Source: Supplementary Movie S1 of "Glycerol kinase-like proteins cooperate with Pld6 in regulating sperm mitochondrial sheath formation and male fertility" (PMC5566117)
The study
The authors used CRISPR/Cas9 to make mice lacking Gykl1 or Gk2, two glycerol kinase-like genes known to be expressed in the testis, and examined the males' fertility and their spermatozoa.

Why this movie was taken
It belongs to the analysis of sperm motility. The paper's methods for motility describe sperm collected from the cauda epididymis of 19-week-old mice into 3% BSA in DMEM/F-12 medium at 37 °C and monitored with a computer-assisted sperm analysis system. Spermatozoa appear bright on a dark background; no fluorescent marker is mentioned for this movie. The movie appears to show clips one after the other, not side by side: the first frame is labelled "WT" (wild type) and the last "Gykl1-/-" (homozygous knockout). Whether any other genotype is shown in between is not known. Each clip probably shows a different field and sample, so sperm cannot be followed across the change of label. Frame interval, playback speed and scale are not given.

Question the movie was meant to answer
How do spermatozoa from wild-type and Gykl1-/- males move, and is there any difference between them in movement or posture?

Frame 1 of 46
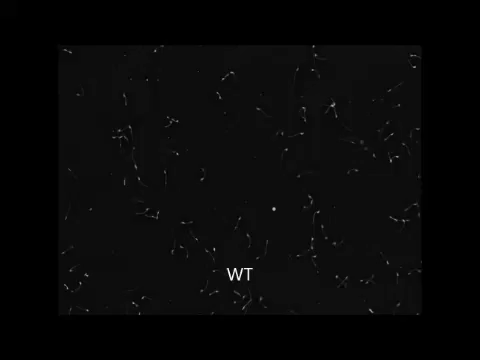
These are wild-type mouse spermatozoa, the reference for how a normal cauda epididymal population swims. Each cell has a compact head carrying the DNA and a long flagellum. In mammalian sperm generally, dynein motors slide the microtubule doublets of the axoneme past one another, and regulated sliding becomes a travelling bend. The midpiece, just behind the head, is wrapped in a helical mitochondrial sheath. The principal piece beyond it has a fibrous sheath that anchors glycolytic enzymes, which supply much of the ATP for beating in mouse sperm. Sperm become able to swim as they mature in the epididymis, and dilution into warm medium activates vigorous beating.

The experiment asks whether losing Gykl1 changes this machine. A glycerol kinase-like protein could plausibly affect energy supply, lipid metabolism or flagellar construction, but this frame cannot separate those possibilities.

Here the heads scatter light strongly and the thinner flagella trail as faint, extended or gently curved lines. The varied curvatures fit flagella caught at different beat phases, although some cells may be bent at rest. Most cells lie apart in mixed orientations, while a few cross or gather in small groups. One still frame cannot show which are swimming; that needs displacement in later frames.

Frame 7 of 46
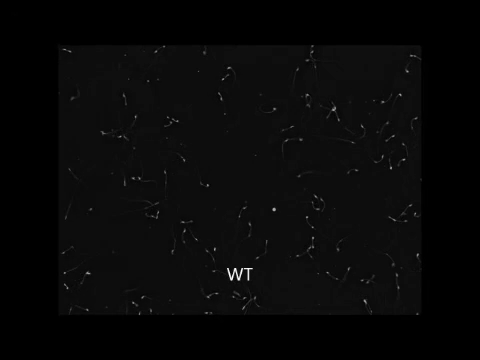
Many wild-type spermatozoa are now shown to be driving themselves. Heads advance or turn while their flagella change curvature between frames: the isolated cell left of centre shifts gradually as its tail goes from curved to straighter to bent again, and one on the right swings its head around as its tail curls into a deep hook. Changing bends mean that dynein-driven sliding is being switched along and across the axoneme, with ATP available to power it. Bulk flow is an unlikely cause, because the round particle near the centre and several neighbouring sperm hold their positions.

The population is nevertheless mixed. The star-shaped group keeps its arrangement, probably because its cells adhere to one another or to the chamber, and some single cells keep the same curve, supporting the earlier caution that a bent tail need not be beating. A stationary sperm alone is therefore not a mutant trait. Tails that look longer are probably just better resolved, and beat frequency and speed remain unknown.

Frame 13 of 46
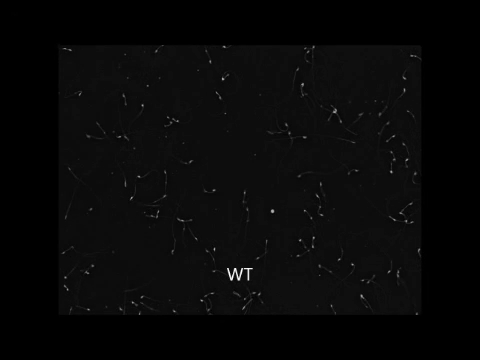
The wild-type flagella reverse their bends as well as forming them, so in these cells a deep curve is a passing phase of the beat rather than a fixed shape. The isolated sperm left of the round particle goes from a cup through a straight tail to an arch curved the opposite way, then back to a cup. The hooked cell beside the star-shaped group opens its tail as its head swings outward, and in the small cluster below it one sperm pulls steadily away from its neighbours, gaining about a midpiece length. Opening, reversing and re-forming bends fits dynein activity alternating between opposite sides of the axoneme.

Beating and travelling are separable, however. Two sperm cross to the left of the star-shaped group. One holds its head in place while its midpiece flexes slightly; the other swings its head from side to side over a tail that alternately hooks and straightens, yet gains only about half a midpiece length. Heads may be stuck to the chamber, or the bends may produce little net thrust. Other single cells keep the same curve throughout and could be quiescent, damaged or adhered. A useful test for the knockout is therefore whether its tails can straighten and reverse, not just whether heads stay put.

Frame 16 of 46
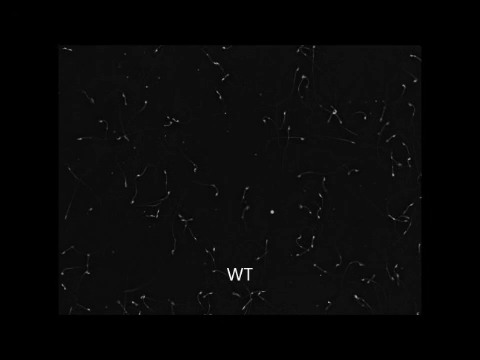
The motile wild-type sperm keep turning flagellar bends into large head movements, because a free-swimming cell must counter-rotate when its tail sweeps sideways. Just right of the star-shaped group, one sperm's head swings from pointing away along a nearly straight tail to pointing back down, as the tail bends into an arch. Further below, the sperm that left the small cluster swings its head to one side, blurs, then swings it back and ends about half a midpiece length further on, so wide sideways beating accompanies slow net progress. The sperm left of the round particle goes from a shallow cup through a straight tail to an arch curved the opposite way, strengthening the evidence that wild-type axonemes can reverse a bend.

Such deep bends could reflect calcium-dependent, hyperactivation-like beating, which BSA-containing medium can support, but calcium and capacitation are not measured here. Shapes change so much between successive frames that the beat is probably undersampled, so its frequency cannot be read. The long, straight-tailed sperm beside these cells remains unchanged, so wild-type inactivity persists.

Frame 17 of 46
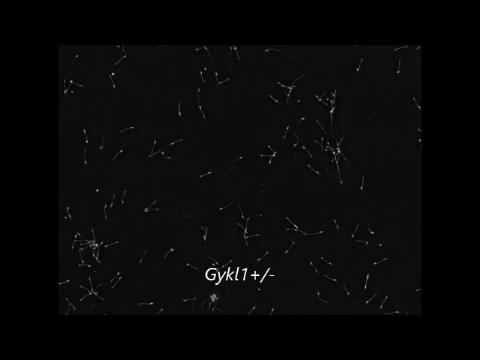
The comparison now moves to heterozygous spermatozoa, from males with one intact Gykl1 copy. These are different cells, so their new arrangement is not something the wild-type sperm did. Meiosis should give half of these sperm the mutant allele, but spermatids generally share transcripts and proteins through cytoplasmic bridges, so even those cells probably developed with some Gykl1 product. The clip therefore asks whether half the gene dose is enough.

At this instant, many heterozygous cells hold a straight, bright segment behind the head, probably the mitochondria-wrapped midpiece, where several wild-type cells were curved. In some, the faint principal piece leaves at an angle near this segment's end. That could be a passing bend or a fixed kink at the midpiece–principal piece junction. More sperm also gather in star-shaped clumps, which could reflect adhesion or sample handling. Only later frames can show whether these tails beat.

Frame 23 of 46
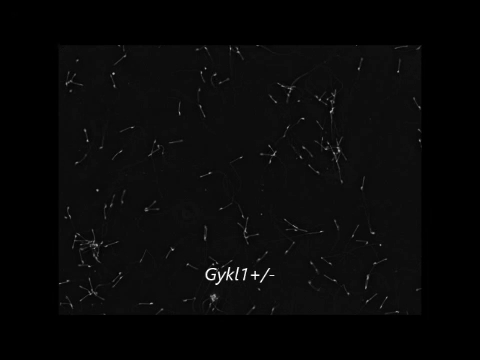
At least some heterozygous sperm run a full bending cycle, but most cells in this field stay still. Just right of the small star-shaped group, one sperm hooks to one side, straightens, hooks to the opposite side and straightens again, ending about a midpiece length further on. Right of the label, another turns from a cup to an arch and back to a cup while advancing about as far. In the three-cell group, a third changes more slowly from a shallow cup through straight to a hook curved the other way. Such reversals fit dynein activity switching between sides of the axoneme, as in wild type, so one intact copy can probably support the basic beat.

Others change in one direction only: in the vertical pair at the left, the lower sperm swings its head sideways in the first frames, then largely holds the bend, and just above the label two splayed cells close into a parallel pair. These local changes argue against drift, although contact could move paired cells.

Fewer cells move than in the wild type. Adhesion, sample condition or weaker activation could explain that, so it does not establish a gene-dose effect. Many straight midpieces keep their shape and angle, which makes them resting rather than mid-beat; whether the faint tail angles are fixed kinks remains unresolved.

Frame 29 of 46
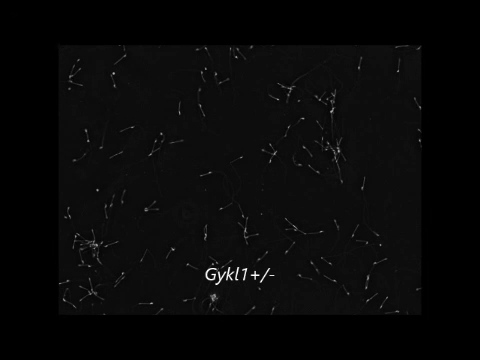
The active heterozygous sperm keep reversing their bends, so their dynein switching is sustained rather than a single stroke. Just right of the small star-shaped group, one hooks to one side, straightens, bends the opposite way, straightens again and ends in a deep hook on that second side. In the three-cell group, the change is slower: the hooked sperm opens into a wider arc and lifts its head away from its neighbours. Both remain cell-by-cell changes, with nearby resting cells as fixed reference points.

Thrust is rarer. The sperm right of the label reorients as it beats and again advances roughly one midpiece length, so at least one heterozygous cell turns repeated bends into continued progress. The long-tailed cell at the right slowly straightens behind its head with little travel. Most others keep their posture, whether alone or clumped. Adhesion, low energy supply or poor sample condition could each explain that, and gene dose cannot be singled out.

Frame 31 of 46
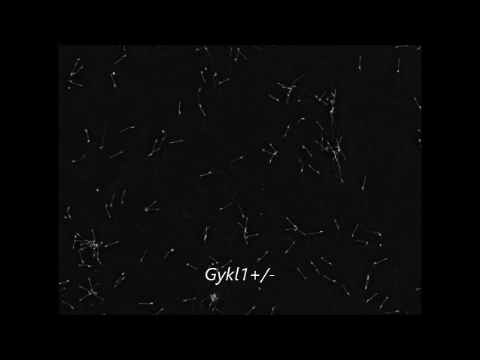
The few active heterozygous sperm are still cycling and reversing their bends at the end of their clip. Just right of the small star-shaped group, one opens its deep hook, passes through a nearly straight posture and ends in a shallow arc curved the opposite way, swinging its head downward. It has now repeated this reversal several times, so dynein activity probably still switches regularly between opposite sides of the axoneme with one intact Gykl1 copy. Right of the label, another sperm swings through a hook and then straightens, its head gaining less than a midpiece length.

The long-tailed cell at the right behaves differently: the region behind its head bends again gradually while the head barely moves, so its earlier straightening was probably part of a slow beat. Fast and slow beaters in the same field suggest cell-to-cell differences in energy supply, activation or surface contact, which the movie cannot separate. Most neighbours and clumped cells keep their posture, arguing against bulk flow as the driver.

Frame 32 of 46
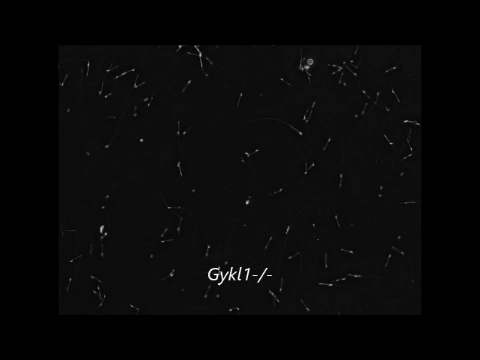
The movie now turns to homozygous knockout spermatozoa, which developed without functional Gykl1 from either allele, so no wild-type product could be shared between spermatids. These are new cells, and the changed layout is not movement.

The knockout testis still makes sperm with heads and long flagella: one above the centre carries a smoothly arched tail many midpiece lengths long. Several others hold a short, straight segment behind the head, probably the midpiece, from which the faint principal piece turns off sharply. The cell just right of the label and one at the left edge are bent almost at right angles. Such angles could mark a weak midpiece–principal piece junction, perhaps from a faulty mitochondrial sheath, but that is a guess. Heterozygous cells showed similar angles, so the posture is not unique to the knockout.

Isolated bright dots could be heads seen end-on, detached heads or debris. Whether these tails beat, and whether the angles open, needs later frames.

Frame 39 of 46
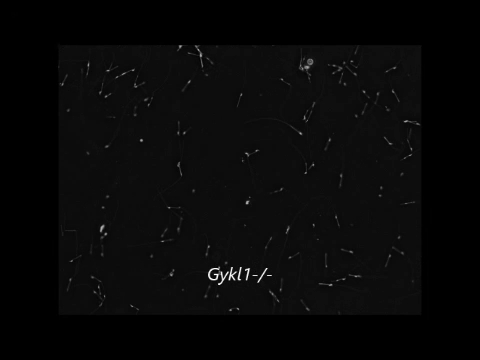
The knockout spermatozoa are almost immobile over this interval: no cell travels and no flagellum runs through the deep, reversing bends seen in the other two fields. Nearly all heads stay in place and tails keep their shapes, whether cells are isolated or clumped. The clear exception is small: in the clump at the top edge, one straight segment swings a few degrees to one side and back while the cell joined to it curls at its end. This could be weak residual bending, or one cell tugging another passively. Wild-type and heterozygous fields contained resting cells too, but over similar numbers of frames some sperm there were bending strongly.

The sharp angles do not open. In the chain of cells left of centre, straight segments, probably midpieces, still meet their faint principal pieces at the same abrupt turns, so these are held postures rather than beat phases. The long arched tail is equally fixed, so immobility is not confined to angled cells.

An axoneme that cannot bend, too little ATP, failed activation or dead cells would all look much like this. A midpiece defect could underlie both angle and stillness, though that is a guess; sperm lacking the related Gk2 have fragmented mitochondrial sheaths and bend near the end of the midpiece (PMC6473107). Adhesion alone would more likely leave some tails waving. One field cannot exclude poor sample condition.

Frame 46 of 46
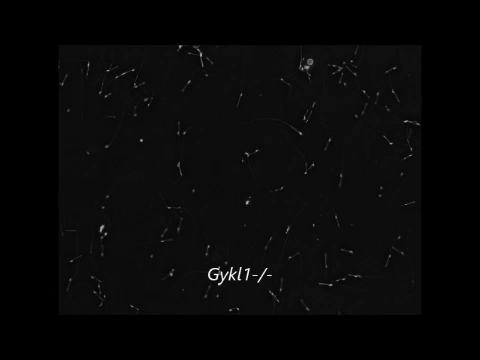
The knockout spermatozoa stay nearly motionless to the end of their clip: no head advances and no flagellum goes through a wild-type-like cycle of deep, reversing bends. At most about 3% of resolved cells left their starting outline during the clip, against roughly two-thirds in wild type and a fifth in heterozygotes, so slow beating like that of the long-tailed heterozygous cell should have shown.

The stillness is not quite complete. The segment in the clump at the top edge swings again, and near the right edge one sperm pivots by only a few degrees while its faint tail changes curvature. These could be weak residual bending in a few living cells, but passive pivoting about an attachment point is also possible, and one slowly tilting neighbour shows no clear tail change.

The sharp turns behind straight, probably midpiece, segments persist in the chain left of centre and the cell at the left edge, supporting a fixed bend rather than a beat phase.

Across these fields, motility is clear in wild type, sparse in heterozygotes and nearly absent in knockouts. Gykl1 loss could impair flagellar structure, ATP supply or activation, but neither those causes nor cell viability is tested here, and one field per genotype cannot establish a dose effect.

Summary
Mouse sperm swim when dynein motors slide axonemal microtubules, powered by ATP, so that bends form, reverse and travel along the flagellum (known from other work). No clock is shown, so times are frame numbers, and each genotype is a different field.

In wild type (frames 1–16), roughly two-thirds of resolved cells left their starting outline. Many formed, opened and reversed bends. Some advanced one to two midpiece lengths, while others beat vigorously with little travel, perhaps because their heads were stuck. A resting minority kept fixed shapes.

In heterozygotes (frames 17–31), about a fifth of cells moved and most stayed still, often with straight, probably midpiece, segments. A few sperm reversed their bends repeatedly from the start of the clip, and two of them advanced about two midpiece lengths, so one intact copy can probably support the beat cycle.

In knockouts (frames 32–46), at most about 3% of cells left their starting outline. None travelled or ran a beat like the wild type's, though a few cells swung or pivoted by some degrees. Sharp turns behind straight segments persisted, as did one long, smooth arch. Sperm with heads and long flagella therefore form without Gykl1, but those in this field hardly move.

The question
The movie answers partly. Within these fields the difference in movement is clear: many wild-type sperm rearrange between frames 1 and 16, whereas nearly all knockout sperm keep their positions and shapes from frame 32 to 46. Posture differs too. Wild-type tails pass through changing curves, while many knockout cells hold a straight segment, often with an abrupt turn behind it. Similar straight or angled cells in heterozygotes (frames 17–31) mean this posture is not unique to knockouts. One field per genotype, with no viability test, scale or frame interval, cannot give speeds, establish a dose effect, exclude poor sample condition or identify the cause.

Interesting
Some knockout sperm hold a sharp turn behind the probable midpiece. This could mark a weak midpiece–principal piece junction, perhaps from a faulty mitochondrial sheath. In mice lacking the related Gk2, almost all sperm bend near the annulus, and sheath fragmentation appears before the bending, which develops in the epididymis (PMC6473107). I am fairly sure the turn is held, but unsure of its site and cause in Gykl1 knockouts. Electron microscopy and mitochondrial staining of caput and cauda sperm could test this and show when it arises.

The smoothly arched knockout sperm is as still as the angled ones, so immobility may not require the kink, while the few small swings hint that some cells may keep weak bending. Energy supply, activation or viability could fail separately. Confidence is moderate for the arch, as this is one clear cell, and low for residual bending. Viability dye, ATP measurement and reactivation of demembranated sperm with added ATP would separate dead, energy-starved and structurally blocked flagella.

Heterozygous sperm are less often active than wild type, yet their active cells reverse bends and advance much as wild-type cells do. In the companion Gk2 movie the heterozygous field was only modestly less active than its wild type, while the knockout was almost still. Partial dosage or incomplete sharing of Gykl1 product between spermatids could explain the sparse activity, but sample handling is equally plausible, so confidence is low. Blinded motility analysis of several littermates, with genotyping of sorted motile and immotile sperm, would test it.

